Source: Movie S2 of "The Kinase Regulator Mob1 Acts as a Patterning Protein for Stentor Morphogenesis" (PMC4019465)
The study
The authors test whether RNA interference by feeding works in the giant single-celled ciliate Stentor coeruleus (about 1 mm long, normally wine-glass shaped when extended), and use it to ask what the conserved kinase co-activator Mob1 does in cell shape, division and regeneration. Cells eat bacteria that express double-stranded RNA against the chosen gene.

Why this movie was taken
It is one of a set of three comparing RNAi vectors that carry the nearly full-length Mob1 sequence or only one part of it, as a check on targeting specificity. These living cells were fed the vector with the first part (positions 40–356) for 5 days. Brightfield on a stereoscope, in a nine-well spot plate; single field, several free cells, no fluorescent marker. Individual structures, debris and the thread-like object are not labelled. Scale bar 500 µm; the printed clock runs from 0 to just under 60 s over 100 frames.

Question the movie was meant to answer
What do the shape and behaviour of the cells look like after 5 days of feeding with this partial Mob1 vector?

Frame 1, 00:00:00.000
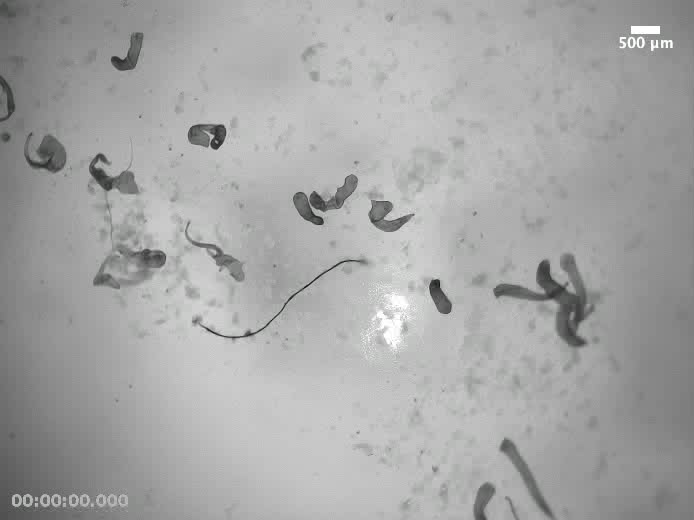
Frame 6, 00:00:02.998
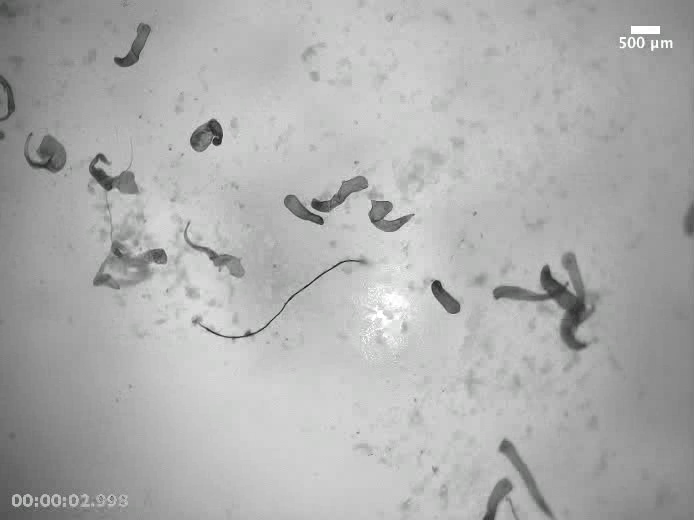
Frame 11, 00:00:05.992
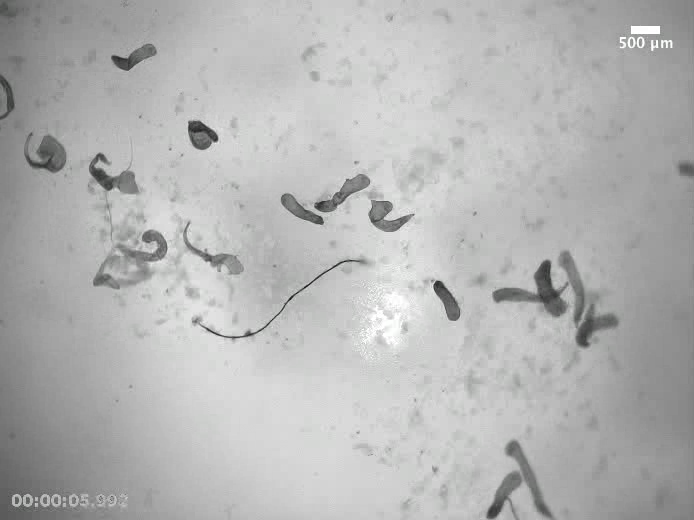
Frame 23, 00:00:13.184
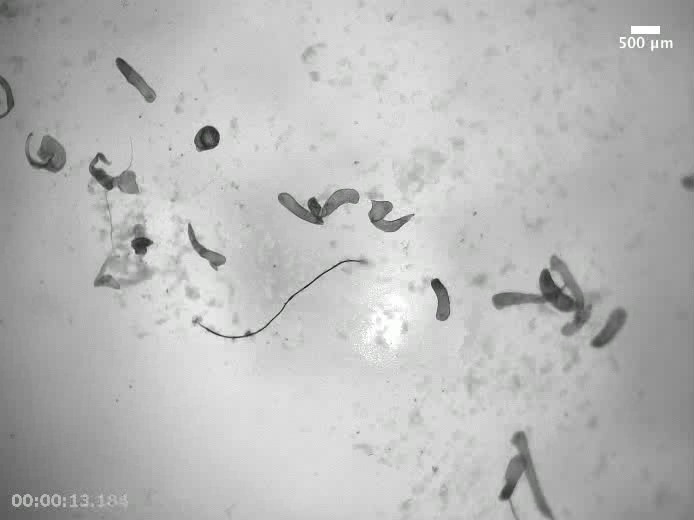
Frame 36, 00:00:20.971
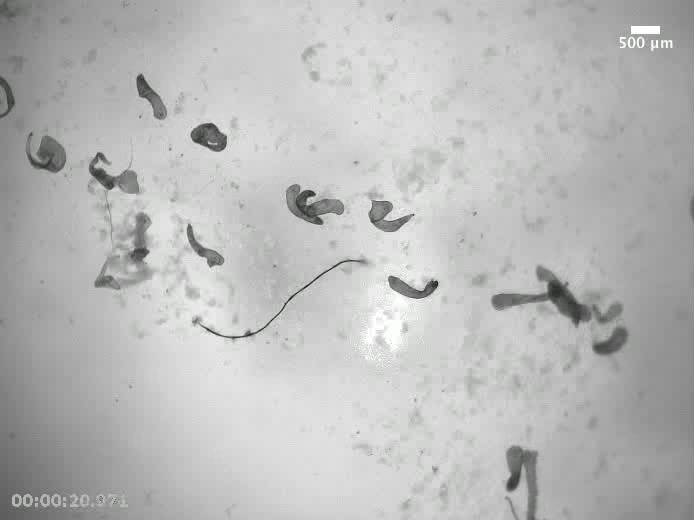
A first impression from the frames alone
Lone cell roughly doubles its apparent length over about 35 s, with its dark narrow end opening out late. Seen: by rough scale-bar measurement the cell goes from about 0.55 mm to about 1.1 mm between frames 1 and 60, becoming slimmer and paler. Its dark hooked end becomes a pointed tail only late. My notes called this mainly pivoting. Known: Stentor re-extends over tens of seconds after contraction. Inference: the cell may have contracted before the movie and then recovered, with the tail last, so microtubule-based extension could still work in at least this cell. Tilting into the focal plane is the main rival.

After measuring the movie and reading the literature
One Mob1-depleted Stentor stretches out while anchored
One giant single-celled Stentor, fed RNA to silence the gene Mob1, nearly doubled its length in about 35 seconds while getting thinner, which is mainly ordinary stretching-out and not just a tilt towards the camera.

What is missing comes first: there is no control-RNAi movie, the preceding contraction was not filmed, nothing labels microtubules, and the clear event is one cell (1 of 2 measured in this movie, 0 measurable re-extensions in the two others).

Stentor snaps short using myonemes and then stretches out slowly. The first reader suspected that one Mob1(RNAi) cell was stretching out, with tilting as the main rival. The pixels answer that part. The cell is an isolated object held at its darker, narrow posterior end until about frame 69. Its midline lengthens from 0.64 to 1.18 mm by about 35 s while mean width drops from 220 to 163 µm. A rigid cell tipping into view would lengthen without thinning. Width instead falls with length with an exponent of -0.53 to -0.58, near the -0.5 of a constant-volume body, at three thresholds.

Some measurements are less tidy. Apparent volume rises 10-18% and the posterior outline sharpens, so a little tilt or unfolding of the hooked tail may contribute. Giving all that excess to tilt still leaves a real elongation of about x1.6-1.7. A known contraction in Movie S3, 75 to 31 pixels in one frame interval, shifts the same volume estimate by 24%, so the estimate is only that good. Integrated absorbance proved uninformative.

About a quarter of the gain comes in a 2.4 s step at frames 25-29. The tail tip tapers late, but the posterior quarter of cell volume lengthens as much as the middle and the anterior quarter least, so 'tail last' holds only for the tip.

Recovery from an earlier contraction is likely but inferred. Microtubule-driven extension is established for Stentor generally and untested here; Mob1, not tubulin, was the target.

The source paper does not report this behaviour in the passages read, but it assumes it: shape was measured on 'live, fully extended cells', and Figs S7, 5 and S6 show extended Mob1(RNAi) cells. The nearest paper makes it routine: mob1 dsRNA-injected cells were scored alive if they could extend and contract, and were left a minute to extend. Another gives 1-2 min for re-elongation after contraction.

The observation is confirmed for one cell and tilt is rejected as the sole cause, but the biology is known. Tapping control and Mob1(RNAi) cells and comparing regional extension curves would show whether the abnormal posterior changes the order or speed.

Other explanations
1. Rigid tilt as the whole cause: about 3%. Predicts constant width; seen x0.74. As a minor part: about 35%; for: volume +10-18%, rising posterior sharpness, swing during the fast step.
2. Unfolding of the dark, hooked posterior end: about 30% as a contributor; for: hook in frame 1, posterior sharpness rise; against as main cause: all four equal-volume quarters lengthen and the mid-body thins.
3. Exposure or threshold artefact: about 1%; gain rises 0.83 to 1.0 but was corrected and three thresholds agree.
4. Posture change without a preceding myoneme contraction: about 25%; the start is not filmed.
5. Stretching by ciliary pulling against the anchor: possible contributor, untested.

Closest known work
Nearest: PMC13254835 (opened): mob1 dsRNA-injected cells scored alive if 'able to extend/contract', and left 1 minute 'to allow cells to extend' before imaging. Same gene and behaviour; differs in delivery and gives no kinetics. PMC8017755 (opened): Stentor elongate by microtubule sliding over about 1-2 min after myoneme contraction; same process, no Mob1 knockdown. PMC8511388 (opened): reviews KM fibres and myonemes. PMC2108994, Huang and Pitelka 1973: not in the open collection, unread. PMC11018760 (opened): rapid contraction only. PMC4019465: source, opened. Left as new: only one cell's length and width trace.

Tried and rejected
Tilt as sole cause (rejected by width). Exposure artefact. First tracking failed in frame 1 through a merged mask and was redone. Strict anterior-first, tail-last order (not supported by equal-volume quarters). Integrated absorbance as a conservation check: uninformative, it rises about 12% with lengthening here but also about 10% with shortening in S3. Curled S3 cell as a repeat (unreliable mask). Top-left S2 cell: about 50 to 62 px with width 12.2 to 10.0 px, noisy; not counted for or against.

